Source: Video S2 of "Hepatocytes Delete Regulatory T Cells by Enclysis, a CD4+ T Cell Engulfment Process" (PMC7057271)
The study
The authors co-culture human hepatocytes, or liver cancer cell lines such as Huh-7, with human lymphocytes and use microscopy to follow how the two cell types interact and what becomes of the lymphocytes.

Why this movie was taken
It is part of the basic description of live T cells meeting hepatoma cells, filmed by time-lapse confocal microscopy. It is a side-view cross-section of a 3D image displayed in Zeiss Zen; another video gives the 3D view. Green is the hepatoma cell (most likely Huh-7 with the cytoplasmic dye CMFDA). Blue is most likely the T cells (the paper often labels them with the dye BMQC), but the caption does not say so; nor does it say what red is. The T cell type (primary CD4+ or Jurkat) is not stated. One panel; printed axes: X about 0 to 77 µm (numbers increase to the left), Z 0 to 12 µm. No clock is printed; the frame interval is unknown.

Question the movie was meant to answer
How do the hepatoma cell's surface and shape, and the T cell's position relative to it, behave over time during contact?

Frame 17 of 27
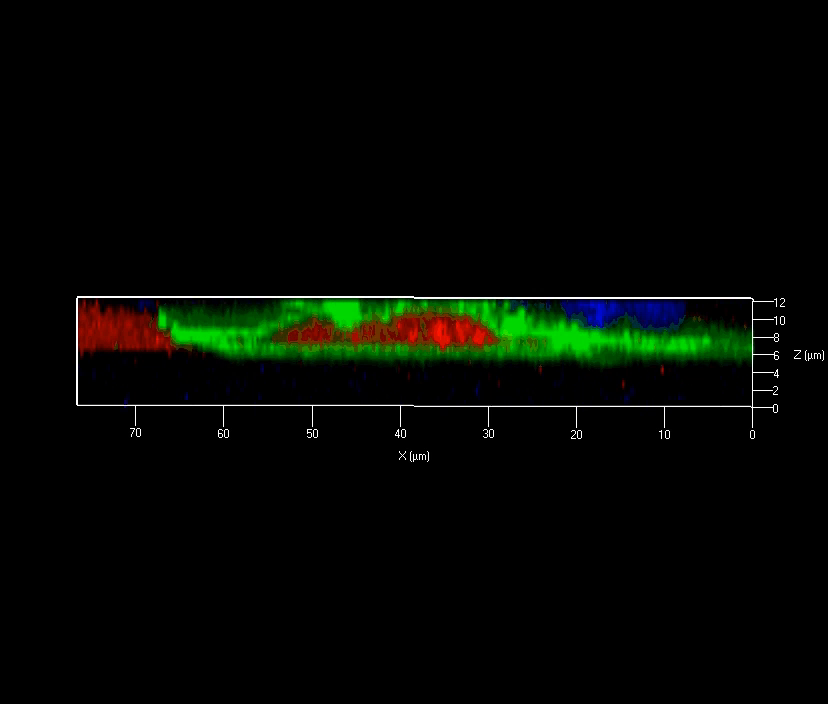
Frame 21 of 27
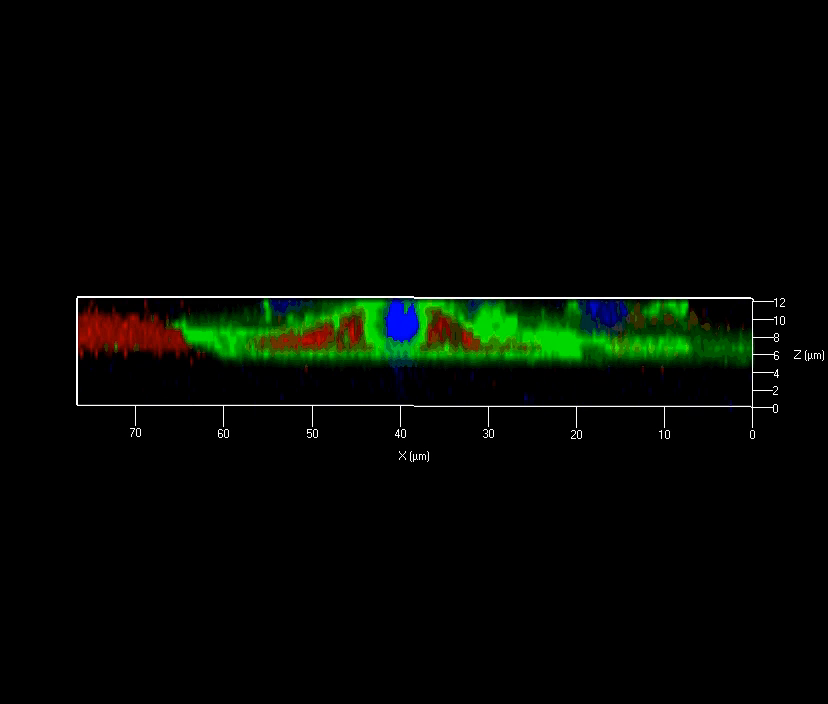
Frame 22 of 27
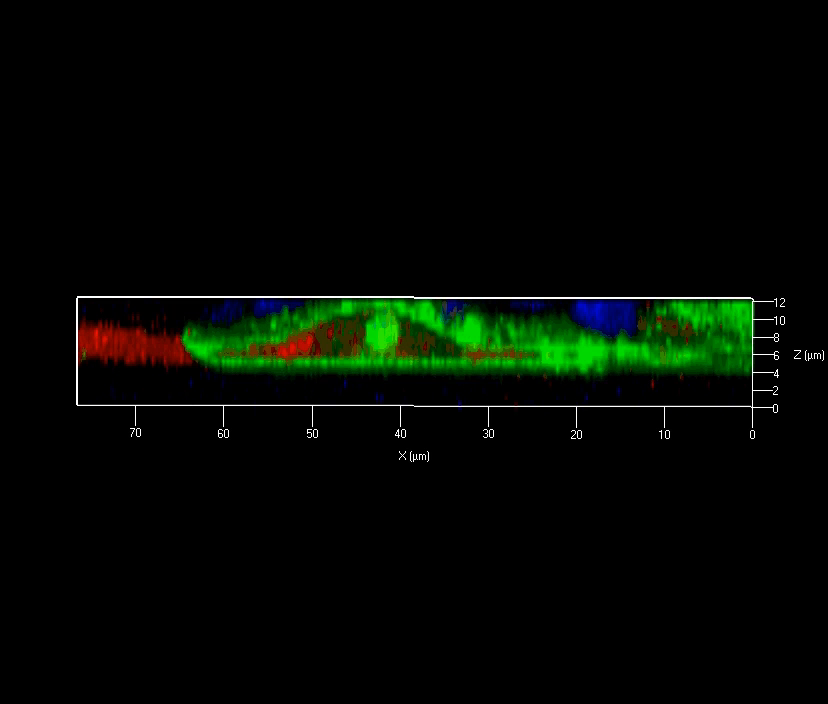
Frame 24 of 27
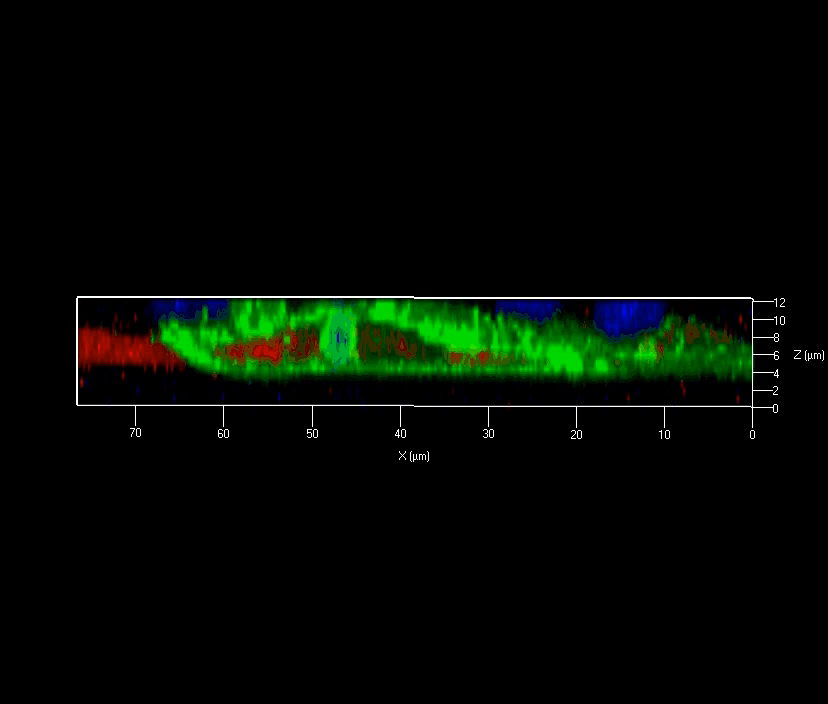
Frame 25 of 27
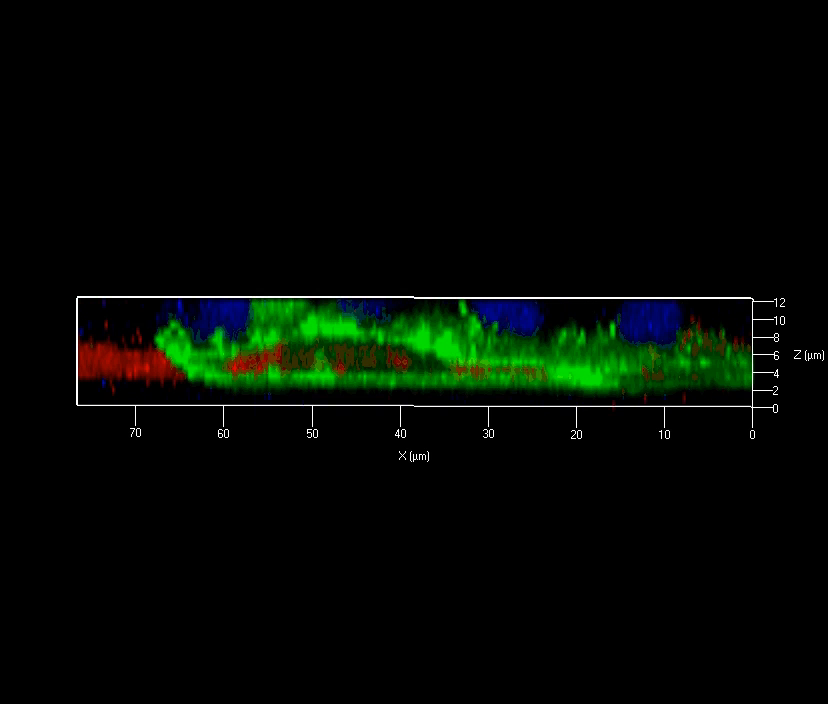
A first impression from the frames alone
A CMFDA-labelled sleeve carries the T cell through a third-label body and splits it into two lobes. Seen: at frames 18 to 21 a bright CMFDA rim about 2 µm thick lines the pocket and separates the T cell from third-label material on both sides. The lens is unbroken at frames 17 and 25 and split at frames 18 to 24 and 26. By frame 26 the column stands near the neighbour-side end of the lens instead of its middle, so it has moved relative to the lens. Inference: if the lens is the host nuclear region, it is being deeply indented or made ring-shaped around a moving compartment. If it is a third-label cell lying under or inside the hepatoma cell, two cells may be nested in one host. The label's identity is unknown, and part of the pattern comes from where the section falls.

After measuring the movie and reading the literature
Red lens is probably the host's own cytoplasm
In one liver cancer cell filmed in section, the red "lens" split around a swallowed T cell is most likely the host's own red-dyed cytoplasm around a pocket of its green-tagged membrane, as the paper's labels imply, and not a split nucleus or a third cell.

Three tests the claim needs cannot be run: a nuclear marker, a singly dyed control and a 3D reconstruction. Label identity therefore rests on the paper's text, and everything below concerns one host cell with one T cell.

The pattern the first reader described is in the pixels. In frames 18-21 a green wall lies on each side of the blue T cell, 1.6-2.4 µm thick on the left but 0.6-1.9 µm on the right. Red inside the host is low at the pocket in 8 of 10 frames, though frame 22 is not a clean gap. It is one segment in frame 17 and dim but roughly continuous in 25. The pocket moves from about X 41 to X 52, closing on the host edge by 7-8 µm, so drift alone does not explain it.

The reading depends on the labels. Figure S1's legend names CMTPX for red host cytoplasm, CD81-GFP for green host membrane and BMQC for blue T cells, and the main text assigns Videos S1-S4 to that experiment. Videos S5 and S6 carry those label names on screen. Green is then very probably not CMFDA, and the lens is most likely the host's own cytoplasm around a vesicle lined by host membrane. A thin red strip is already in the host before the pocket forms, and the red neighbour in Video S1 has a dark centre, as for a dye low in the nucleus.

The change between split and unbroken fits an off-centre section. T cell positions align Videos S2 and S4 at one offset (r 0.97, n = 6). There, frames 17, 22 and 23 pair with S4 images holding a full-width T cell. Against this, host-edge alignment preferred another offset, with an edge finder that failed in several S4 images, and host base was weak. Frame 25 has no partner. At 2 of 7 S4 time points red lay on the right only.

What remains is small: one vesicle shifts inside its host, and the dim part of the lens might include the host nucleus. Whether the cell presses on the nucleus or pushes cytoplasm aside is untested. A bent host nucleus would be expected from entosis, where crescent nuclei are a criterion. I found no discussion of host nuclear shape in the passages read of the source or its follow-up reviews, and Figure 3 adds nothing on it.

Verdict: the observation is real, the proposed interpretations are not supported, and this is most likely the paper's own vesicle seen in section.

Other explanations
(a) Lens is the host nucleus, split or ring-shaped: about 3%. Against: cytoplasmic dye, dark nucleus in the S1 neighbour, red peak about 220 in frame 18 versus about 120 in the neighbour. Not excluded: the dim part in frames 22-26 (mean red 15-37 on the right) could include the nucleus.
(b) A separate red cell nested in or under the host: about 4%. For: red neighbours exist and Huh-7 entosis occurs (Fig 4A). Against: red is the expected dye of the hepatoma cells, and by eye one green envelope encloses it with no second boundary. No 3D reconstruction was possible.
(c) Green is CMFDA in cytoplasm: about 3%. Against: green forms a shell around the lens and pocket, and the Fig S1 link.
(d) Opaque rendering hides weak red under the green rim: likely contributes to rim sharpness and thickness; unlikely to be the whole gap, since S4, made in other software, shows 0-2 red pixels within the T cell at 7 of 7 time points (that red mask excludes strongly blue pixels, so it is a weak test).

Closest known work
Nearest: PMC7057271 (source, opened at passages): same experiment, names the labels and the membrane-lined vesicle. Left unmentioned there: the split red layer and a several-µm vesicle shift in one cell.
PMC7563411 (entosis review, opened at passages): stretched host cytoplasm around the vacuole and a crescent host nucleus are standard criteria; cargo is another tumour cell, not a T cell.
PMC7247839 (same-group review, opened at passages): enclytic vesicle and beta-catenin; no host nuclear shape found.
PMC8089374 (same-group review, opened at passages): vesicle and cargo fate; no host nuclear shape found.
PMC10907354 (entosis review, abstract opening only, not opened): crescent nucleus.

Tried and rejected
Stage drift as the whole cause of the shift: rejected, because the distance to the host edge also shrinks. S2 host-edge finding failed in frame 23 (X 76, a loose green fragment), so it was dropped. S2-to-S4 time matching: T cell position gave a clear offset (r 0.97, n = 6), host edge did not agree and its S4 edge finder failed, host base was weak. Literature searches found nothing on host nuclear damage by T cells enclosed in hepatocytes. Not possible here: nuclear marker, single-dye control, 3D reconstruction.

